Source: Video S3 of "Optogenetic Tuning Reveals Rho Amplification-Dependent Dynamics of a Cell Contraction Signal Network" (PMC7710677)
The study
The authors combine light-controlled perturbations, TIRF microscopy and mathematical modelling in cultured human U2OS osteosarcoma cells to study how the Rho activator GEF-H1, the small GTPase Rho and non-muscle myosin-IIa regulate one another near the plasma membrane.

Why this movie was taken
It records spontaneous signalling, without a local light perturbation, in a cell treated with nocodazole, which depolymerises microtubules and releases GEF-H1 into the cytosol. The exact time since drug addition is not given for this movie (the methods state 30 µM, 45–90 min). TIRF shows signal near the attached cell surface. Left: Rho activity sensor mCherry-Rhotekin-GBD, which binds active Rho. Centre: myosin heavy chain EGFP-NMHCIIa (labelled Myosin 2). Right: both combined; judging from the frames, the Rho sensor is green and myosin magenta. One frame every 3 s, 200 frames, printed clock 00:00 to 09:57 min:sec. Scale bar 10 µm.

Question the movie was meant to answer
How, if at all, do the Rho sensor and myosin signals vary over time and across the attached cell area, and how do the two signals relate in place and timing?

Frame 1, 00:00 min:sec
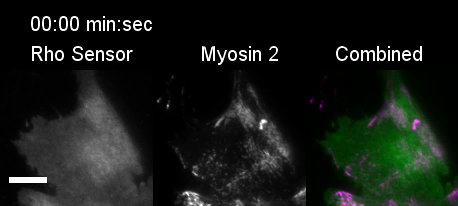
Rho, a membrane-bound switch, controls contraction at this U2OS cell's attached surface. GEF-H1 loads Rho with GTP; active Rho then drives actin assembly through formins and, through ROCK, raises myosin light-chain phosphorylation, so myosin-IIa assembles into bipolar filaments that pull on actin. Microtubules normally hold GEF-H1 inactive. Nocodazole has released it, so the cell should have high capacity to activate Rho with no local trigger. The movie asks whether that activity stays steady or fluctuates, and whether myosin leads, follows or feeds back on Rho.

At this moment active Rho shows no sharply bounded focus. The Rhotekin-GBD sensor is spread across the attached area, strongest in a soft-edged, mottled patch of the cell body, where it is about twice the lamella's level, and weaker in the narrow neck and along the long straight edge. Part of this is probably unbound sensor in the cytosol, or closer contact with the glass, but Rho may already be active in the patch; one frame cannot say whether it is rising or steady. Myosin is already assembled and much patchier: puncta and short arrays, probably filament clusters, concentrate in the neck and along the straight side, with scattered puncta in the cell body, while much of the flat, jagged-edged lamella has little. The two signals overlap only broadly; their timing is still unknown.

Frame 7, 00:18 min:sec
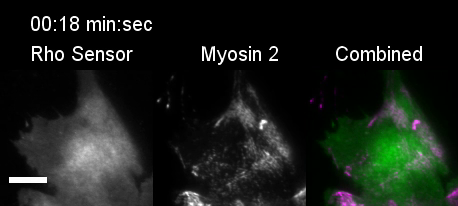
Rho is switching on across the cell body with no local trigger, so its activity is not steady in this cell. The Rhotekin-GBD sensor builds up over about 15 s in a broad, soft-edged area roughly 15 µm wide, growing out of the patch already present at 00:00, and rises by about 60% in the mid-body. It is strongest at 00:18, when its brightest part lies on the side facing the lamella. The neck and jagged lamella do not brighten with it, so this is local recruitment of sensor to active Rho rather than a cell-wide rise. The pulse was probably under way when recording began, so its true start is not seen.

Such growth suggests self-amplification: in other work, active Rho recruits its own activator GEF-H1 to the membrane (PMC13646499), and PH domains of this GEF family bind active Rho (PMC5988292). GEF-H1 is not imaged here, so that remains an inference.

Myosin shows only a small rise, from a very low level in the mid-body; its clusters stay mostly along the straight side and neck. Existing myosin density therefore does not predict where Rho fires. If myosin responds strongly, it does so later, as ROCK signalling and filament assembly would require. Closer membrane contact is less likely as the cause, since on the lamella-facing side of the patch myosin rises much less than Rho.

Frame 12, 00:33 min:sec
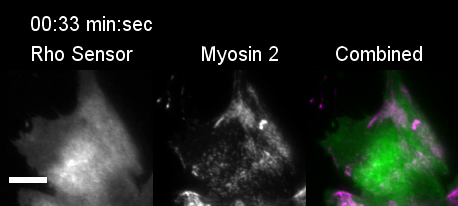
Rho activity is now spreading as a front: from its first site, the patch extends about 5 µm toward the lower cell body and base of the lamella in 15 s, roughly 0.3–0.4 µm/s, and intensifies. The sensor signal falls on the flank facing the straight edge, so Rho is probably switching off there while new Rho fires ahead. The myosin clusters are not swept along with it, which favours local activation and inactivation over bulk cortical flow. Self-amplification plus diffusion of active Rho or its activator could drive this advance.

Myosin has started to respond: more puncta dot the cell body within and around the Rho patch, probably filaments assembling or becoming immobilised on actin. Since Rho was already rising there by 00:06, myosin appears to lag by some 10–25 s, as the ROCK step predicts. Myosin in the neck brightens too, by about a quarter, although the sensor there hardly rises, so early myosin gain is not confined to the zone of strong Rho. In other work, myosin can inhibit GEF-H1; whether that switches Rho off here is not yet shown.

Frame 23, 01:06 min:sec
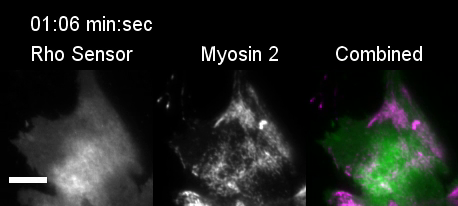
The Rho pulse has peaked and is now switching off, while the myosin it probably triggered keeps building. Rhotekin-GBD recruitment in the lower cell body is strongest at about 00:45-00:48, then falls steadily to 01:06, though the patch still stands above the lamella. The front makes little further headway, so loss of active Rho now outpaces new activation.

Over the same period myosin-IIa goes from separate puncta to a denser, partly connected meshwork with dark gaps, mostly inside the area Rho occupied. Probably ROCK-phosphorylated myosin is adding filaments, and these are drawing actin into clusters. Myosin is still high or rising at 01:06, so it trails Rho's peak by at least about 20 s; the shorter lag given earlier described onset only.

Rho falling as myosin accumulates fits delayed negative feedback, perhaps through myosin sequestering GEF-H1. However, GAP-driven GTP hydrolysis or local activator depletion could also end the pulse, and timing alone cannot separate them.

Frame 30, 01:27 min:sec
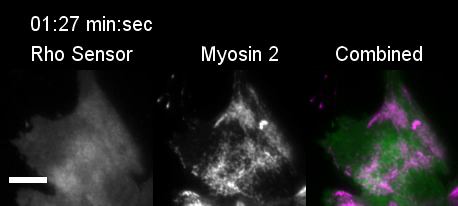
Rho is shutting down across the cell body while the myosin-IIa it probably recruited is still assembling, so the pulse is passing into a phase of falling Rho and rising myosin. Rhotekin-GBD recruitment falls throughout the patch over these 21 s, leaving weak remnants near the lamella base and mid-body. The neck and lamella dim far less, so photobleaching cannot explain the loss; active Rho is being inactivated locally.

Myosin gains roughly a quarter more signal in the mid-body and at the lamella base, forming a dense, coarse meshwork with its brightest clusters in the lower cell body, about 40 s after Rho's peak. Assembly therefore continues while its signal declines. In other work on such pulses, myosin recruitment also peaked about 40 s after Rho (PMC13646499), so ROCK signalling and filament growth probably set this delay.

The decline under high myosin still fits myosin inhibiting GEF-H1. However, one Rho remnant lies among dense clusters, so myosin density alone does not set where Rho survives. Whether Rho stays off until myosin clears would test the feedback better.

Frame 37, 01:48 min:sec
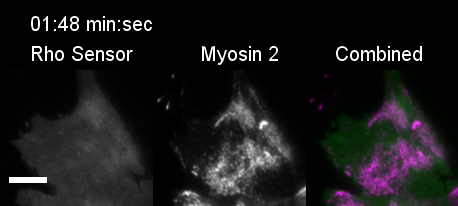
Rho has now almost completely switched off in the cell body, ending a local pulse that was already under way at 00:00 and so lasted at least about 100 s, while myosin-IIa remains largely assembled. The remnant near the lamella base, lying among dense myosin, goes first and is mostly lost by 01:36. The mid-body remnant fades by about 01:45, leaving sensor there near the lamella's level. The neck and the straight margin, which took little part in the pulse, are again the stronger regions.

The earlier Rho remnant among dense clusters therefore only delayed shut-off by seconds, so it weakens the myosin-inhibition idea less than it seemed. GAP activity or activator depletion still fits equally well.

Myosin is turning over from gain to loss, at different times in different places. At the lamella base and in the lower cell body it peaks at about 01:33 and has fallen by roughly a tenth by 01:48, while in the mid-body it keeps rising to the end of this interval. With Rho low, ROCK drive should be falling, so filament disassembly probably now outpaces assembly first in the region that had the densest meshwork.

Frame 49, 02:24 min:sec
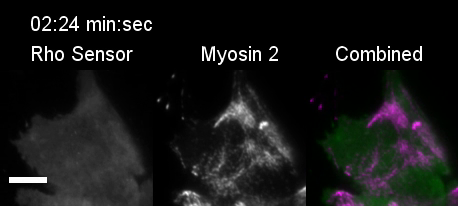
Myosin-IIa is now disassembling throughout the cell body, the delayed loss expected once Rho and ROCK drive have fallen. The meshwork loses nearly half its signal over these 36 s, and by 02:24 puncta and a few linear strands remain, probably filaments retained on actin bundles. It fades largely in place rather than collapsing into one focus, favouring filament disassembly and dephosphorylation over contraction into a clump. Myosin in the neck becomes somewhat denser along its inner rim, so neither bleaching nor loss of focus explains the decline.

Active Rho stays low in the cell body even as myosin clears. Myosin loss therefore does not immediately re-trigger Rho: remaining inhibition, slow activator recovery or a missing trigger could hold it off.

Rhotekin-GBD also weakens in the neck, while the lower straight edge brightens modestly around 02:00–02:06, then dims. This is probably a small, local flicker of Rho that did not spread, suggesting that part of the stronger sensor signal in these regions was fluctuating active Rho rather than fixed background.

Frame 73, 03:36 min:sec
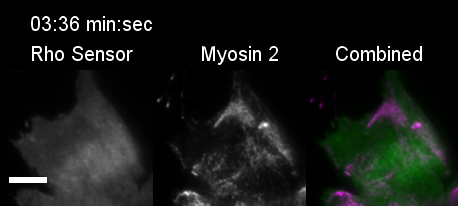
Rho has fired again in the cell body, so this cell's signalling is recurrent and excitable-like. Rhotekin-GBD stays low until about 02:48, rises along the straight edge by 03:00, and intensifies in the adjoining cell body by 03:12-03:24. It then sweeps to the lower cell body at roughly 0.5 µm/s, while the neck and outer lamella change far less. The second pulse thus starts at least 3 min after the first. Both travel the same way, from the body on the straight-edge side toward the lower cell body; since the first pulse was already under way at 00:00, whether they share a starting site cannot be told.

Before the front arrives, cell-body myosin-IIa continues thinning to sparse puncta, and neck myosin also fades by about a third. Rho's return after myosin loss is what a clearing inhibitor predicts, though slow GEF-H1 recovery would look similar. Yet the wave begins where some myosin arrays persist, so low myosin probably permits firing rather than triggering it.

By 03:36 fine myosin puncta are returning behind the front near the straight edge, an early sign that assembly is again following Rho.

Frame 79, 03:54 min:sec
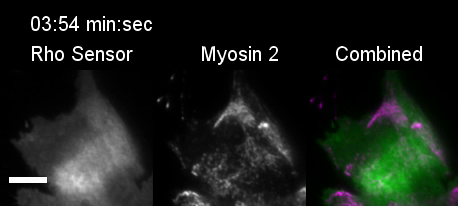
Rho activation has moved from spreading to strong local amplification. The Rhotekin-GBD front reaches the lower cell body beside the lamella base by about 03:42, then barely advances, while sensor there climbs steeply from 03:45 to 03:54 and is still rising. Positive feedback, perhaps active Rho recruiting GEF-H1, probably outpaces inactivation here. The first pulse also arrived from the straight-edge side and peaked in this region, so it may be especially excitable. The lamella stays low, with a fairly sharp boundary, suggesting that it lacks activator or has stronger inactivation.

Rho remains active back toward the straight edge, so this pulse is so far a broad band rather than a narrow travelling wave with rapid shut-off behind it.

Myosin-IIa puncta become somewhat more numerous in the mid- and lower cell body but form no dense meshwork. Rho keeps rising among them, so this modest assembly is not enough to stop it; any myosin inhibition would need more filaments or more time.

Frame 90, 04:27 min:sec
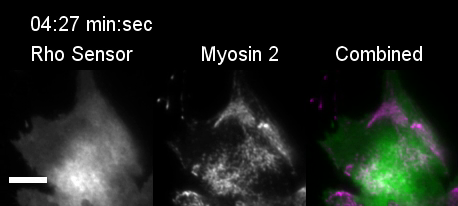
Rho has passed from steep amplification to a sustained plateau, while myosin-IIa assembly catches up beneath it. Rhotekin-GBD recruitment in the lower cell body climbs until about 04:06–04:12 and then stays high, so activation and inactivation are now roughly balanced there. Meanwhile the active zone reorganises: by 04:27 a lobe has strengthened back into the mid-body, the sensor at the lamella base has weakened slightly, and the straight edge, where this pulse began, has dimmed. Rho is thus starting to weaken first where it came on first, as delayed inhibition or activator depletion would predict.

Myosin roughly doubles near the lamella base and in the lower body, climbing steadily through the interval rather than in a step, and puncta thicken into dense clusters there and in the body toward the straight edge. Its rise began some 25–40 s after Rho's in the same places, which again fits ROCK-driven filament assembly. The strongest Rho now lies partly between these clusters, hinting at local inhibition by myosin, but substantial overlap remains, so myosin has not yet shut Rho off.

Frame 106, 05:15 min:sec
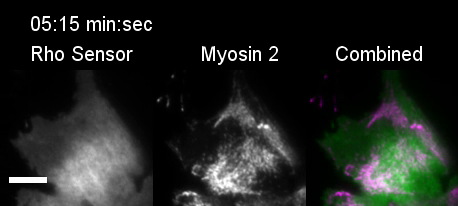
Rho is now being inactivated slowly in the lower cell body, while myosin-IIa there keeps assembling. Rhotekin-GBD recruitment peaks there at about 04:45, then falls, mainly after 05:00 and most in the part nearest the lamella base. Over the same period sensor rises slightly in the body beside the straight edge, so activity becomes more even and shifts toward that side. Meanwhile myosin clusters thicken and join into a meshwork, densest in the lower body by the lamella base, and myosin is still rising at 05:15, about a minute after Rho's plateau began.

The two signals are thus separating in space: Rho has dropped most where myosin is densest, and persists or rises in neighbouring areas with less myosin. This strengthens the case for local inhibition, perhaps through GEF-H1 binding to myosin, although GAPs or activator depletion could give the same pattern. Much of the mid-body still has both, so any inhibition is partial or delayed. Shut-off is also slower than in the first pulse, suggesting that Rho activation is still being sustained beside the meshwork.

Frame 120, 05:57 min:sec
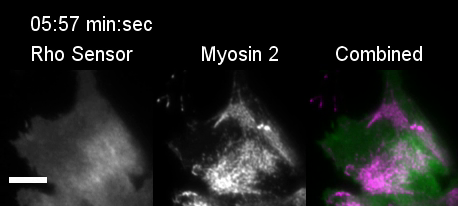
Rho is shutting down across the lamella-side part of the cell body but persists toward the straight edge, where this pulse began. Rhotekin-GBD recruitment at the lamella base falls steadily, most steeply from about 05:30. By 05:57 the main active zone lies in the body beside the straight edge, with a weaker tail into the lower body. This shift is mostly selective inactivation, since sensor near the straight edge holds or sharpens only modestly.

Myosin-IIa remains densest where Rho has fallen most and seems to be near its plateau rather than still building steeply. That spatial match fits local myosin inhibition of GEF-H1. It is not decisive, because myosin is densest where Rho had been strongest, and a local GAP or activator depletion could then switch Rho off in the same place. Surviving Rho also overlaps a moderately dense myosin meshwork, so inhibition would need a threshold or delay. Continued activity on the side that dimmed around 04:27 also shows that shut-off order does not simply follow firing order; Rho was probably sustained or re-excited there.

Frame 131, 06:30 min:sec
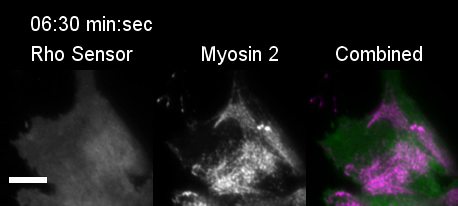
Rho is now shutting off in its last stronghold, the cell body beside the straight edge, bringing the second pulse near its end after about 3.5 min, roughly twice as long as the first. Rhotekin-GBD recruitment there holds until about 06:09, then drops mostly by 06:18, along with the tail in the lower body. A faint, even patch remains at 06:30.

Myosin-IIa is redistributing as its drive moves. The brightest clusters near the lamella base, where Rho fell first, thin into separate strands and puncta, while the meshwork toward the straight edge becomes denser, most clearly from about 06:12. Filaments are probably disassembling where Rho went off early and still assembling where it lasted; the clusters do not visibly slide across as a body.

Late Rho loss thus coincides with local myosin build-up, as delayed inhibition of GEF-H1 would predict. The near-simultaneous fall in the tail, where myosin had long been dense, leaves room for GAPs or activator depletion.

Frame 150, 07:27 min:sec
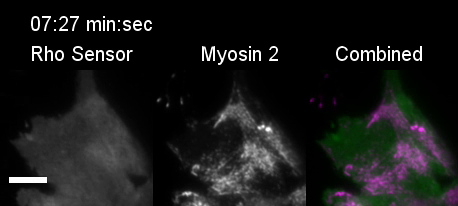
Myosin-IIa is in its second disassembly phase, and the system is recovering from a pulse while Rho stays low. The meshwork of the lower cell body thins steadily over this minute: dense clusters at the lamella base break up into separate puncta and a few strands, largely in place, so filaments are probably dephosphorylating and disassembling rather than being pulled into a focus. Beside the straight edge, where Rho lasted longest, the meshwork holds better and dims only modestly, so myosin loss broadly follows the order in which Rho shut off.

Clearance is slower than after the first pulse, when most of the meshwork was gone within about 30 s. Faint Rhotekin-GBD signal lingers beside the straight edge and fluctuates weakly, slightly higher around 07:18, without growing into a front. This residual Rho may sustain some ROCK drive there. The remaining myosin could in turn hold Rho below its firing threshold, although incomplete GEF-H1 recovery would explain that equally well.

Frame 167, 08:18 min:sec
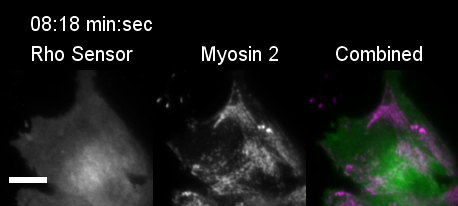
Rho has fired a third time. Weak activity beside the straight edge flickers without growing until about 08:00, then Rhotekin-GBD recruitment rises in the adjoining lower body by 08:09 and climbs steeply to 08:18, filling a patch roughly 10 µm wide that extends toward the lamella base. The neck and outer lamella barely change. This abrupt shift from flicker to growth suggests that positive feedback crossed a local threshold.

Myosin-IIa keeps thinning beforehand, breaking into puncta and strands in the lower body, and shows no matching rise yet. The strongest Rho spans surviving strands and the sparser areas between them alike; only the densest meshwork, beside the straight edge, where residual Rho had lingered without igniting, brightens clearly less. Myosin inhibition could therefore protect the densest zone, but moderate residual myosin does not choose where Rho ignites, so complete clearance is not required.

Rho stayed low for about 1.5 min, versus about 1 min after the first pulse, matching the slower myosin clearance. GEF-H1 recovering more slowly after a longer pulse would also fit.

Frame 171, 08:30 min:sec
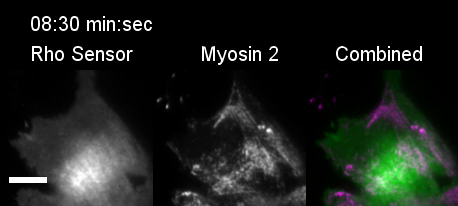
Rho is in the steep amplification phase of its third pulse, with activation clearly outpacing inactivation. Rhotekin-GBD recruitment climbs over these 12 s across the lower cell body, by nearly half, while the active zone's edge advances only about 3–4 µm toward the lamella base and slows. Most of the gain is therefore local build-up rather than travel, consistent with self-amplification, perhaps active Rho recruiting GEF-H1. The lamella stays low beyond a sharpening boundary, and both earlier pulses also peaked here, strengthening the idea that this region is especially excitable.

Myosin-IIa lags again: its existing clusters persist, and signal in the lower body begins to climb, by about a fifth by 08:30. The brightest Rho overlaps the surviving clusters near the lamella base. Once lit, Rho probably overrides modest residual myosin; any inhibition must be graded, or await new filament assembly.

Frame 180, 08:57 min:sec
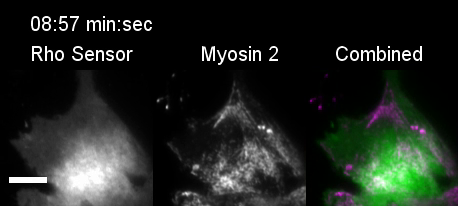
Rho's third pulse has passed from local amplification to broad spreading, with myosin-IIa assembly now catching up. Rhotekin-GBD recruitment in the lower cell body climbs until about 08:42, then stays high; its core is near the display limit, so the exact peak cannot be read. The active zone meanwhile extends a few micrometres toward the straight edge, and its outer flank facing the lamella also keeps rising. The second pulse spread the opposite way, so travel direction is not fixed by the cell's layout and probably depends on which region ignites first.

Myosin climbs steadily over these 27 s, by nearly half near the lamella base and in the lower body and less in the sparser area toward the straight edge. Its rise began some 25 s after Rho's, again fitting ROCK-driven filament assembly.

Rho also rises, more weakly, within the older meshwork beside the straight edge, where myosin does not yet increase. Dense myosin may therefore damp activation without blocking it. A slight dimming by 08:57 at the upper margin of the core, beside the thickening myosin, could be inactivation beginning, but is still small.

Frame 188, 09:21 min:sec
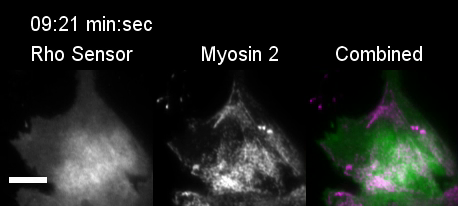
Rho's third pulse is being inactivated at its core while it still spreads outward, so activity is evening out across the cell body. Rhotekin-GBD recruitment in the lower body falls by about a quarter between 08:57 and 09:21, at a nearly even pace. Meanwhile sensor rises in the mid-body, on its lamella-side flank and toward the straight edge, the boundary advancing about 2 µm by about 09:06–09:09 before stalling short of the neck.

Myosin-IIa keeps assembling as Rho falls: clusters near the lamella base thicken into a dense patch, and the mid-body meshwork fills in. Myosin now dominates over Rho at that base, repeating the second pulse's pattern and again fitting delayed local inhibition, perhaps through GEF-H1 binding. Yet Rho persists within the mid-body meshwork, so inhibition is at most partial there, and GAPs or activator depletion could equally lower the core.

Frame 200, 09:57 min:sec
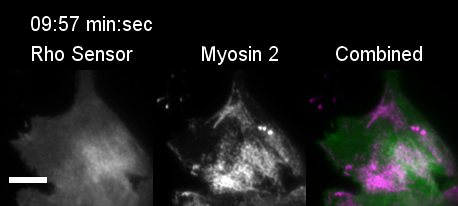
Rho is shutting off from the lamella side inward as the third pulse wanes, while it persists in the cell body toward the straight edge. Rhotekin-GBD recruitment keeps falling at the lamella base and in the lower body, and fades at the mid-body flank too, most steeply from about 09:39 to 09:54. By 09:57 active Rho is confined to a smaller zone, itself now dimming.

Myosin-IIa becomes denser at the lamella base and stays high as Rho falls there, so the two signals separate as they did in the second pulse, around 05:57. That repeat occurred although these two pulses ignited at different sites, so local conditions probably shape shut-off. Surviving Rho still overlaps a dense meshwork, so myosin inhibition would have to be graded or delayed; GAPs or activator depletion remain possible.

Over ten minutes, Rho fired three times, irregularly (successive onsets at least 3 min and about 5 min apart; the first was already under way at 00:00), with myosin rising and then clearing later each time it could be followed. This fits an excitable activator–delayed inhibitor system, but the movie ends before the third clearance and cannot prove causation.

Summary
Released GEF-H1 should load Rho with GTP, and active Rho, through ROCK, should drive myosin-IIa filament assembly. In this nocodazole-treated cell, Rho fired three times without a local trigger. Pulse one was already under way in the cell body at 00:00, peaked in the lower body around 00:45 and ended by 01:48. Myosin puncta appeared by 00:33, formed a meshwork that peaked around 01:33–01:48, and was largely disassembled by 02:24.

Pulse two rose at the straight edge by 03:00, swept to the lower cell body by 03:42, plateaued from about 04:06 to 05:00 and faded by 06:30. Myosin rose steadily from about 03:55, peaked near 05:45–06:00 in the lower body and was slowly clearing at 07:27.

Pulse three ignited in the lower body around 08:00–08:09 and spread toward the straight edge; Rho was shutting off beside dense myosin at 09:57. Self-amplification with delayed inhibition, perhaps through myosin binding GEF-H1, would explain this cycle; other work on adherent cells supports both feedbacks (PMC13646499). Release of microtubule-bound GEF-H1 comes from other work; GEF-H1 was not imaged.

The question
Partly answered. The movie clearly shows that both signals vary. Rho forms irregular local pulses, with onsets at least 3 and then about 5 min apart, that spread through the cell body and mostly spare the lamella and neck (00:33, 03:36, 04:27, 08:18). Myosin follows in roughly the same region: its onset mostly lags by about 15–40 s, its whole time course runs some 45–55 s behind Rho, and it outlasts Rho (01:48). A delay of about 40 s between the two peaks is reported from other work (PMC13646499). Within pulses the signals partly separate, with Rho falling first near dense myosin at the lamella base (05:57, 09:57), although overlap persists elsewhere (04:27), and the third pulse ignited across moderate residual myosin (08:18).

The order fits Rho driving myosin and myosin inhibiting Rho, but one unperturbed cell cannot establish either link. Myosin is densest where Rho was strongest, so GAPs or activator depletion could end pulses in the same places.

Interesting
1. All three pulses became strong in the lower cell body, although the second began at the straight edge and the third in the lower body itself, while the lamella stayed low. Activator supply or GAP activity may differ between regions. The pattern is fairly certain, the cause unknown. Image GEF-H1 alongside Rho, and photoactivate Rho equally in both regions.

2. Neck and cell-body myosin followed different courses. Neck myosin did not pulse with Rho: it rose until about 02:24, then faded to around half, and the upper straight-edge arrays thinned too, while cell-body myosin rose and fell and peaked higher in later pulses. The cell may be shifting filaments from a slow-turnover neck pool to the pulsing cortex. The changes are clear, the exchange a guess. Compare myosin recovery after photobleaching in both places, image actin, and add a ROCK inhibitor.

3. The cell's outline barely changed despite large myosin pulses. Yet while myosin assembled, its clusters crept toward the lower cell body at about 0.2–0.5 µm/min, and this convergence largely stopped during clearance, so the filaments probably do contract, against adhesions that resist. I am moderately sure of the small movement, but force was not measured. Combine traction-force microscopy with both sensors, then weaken adhesion or inhibit myosin's motor.

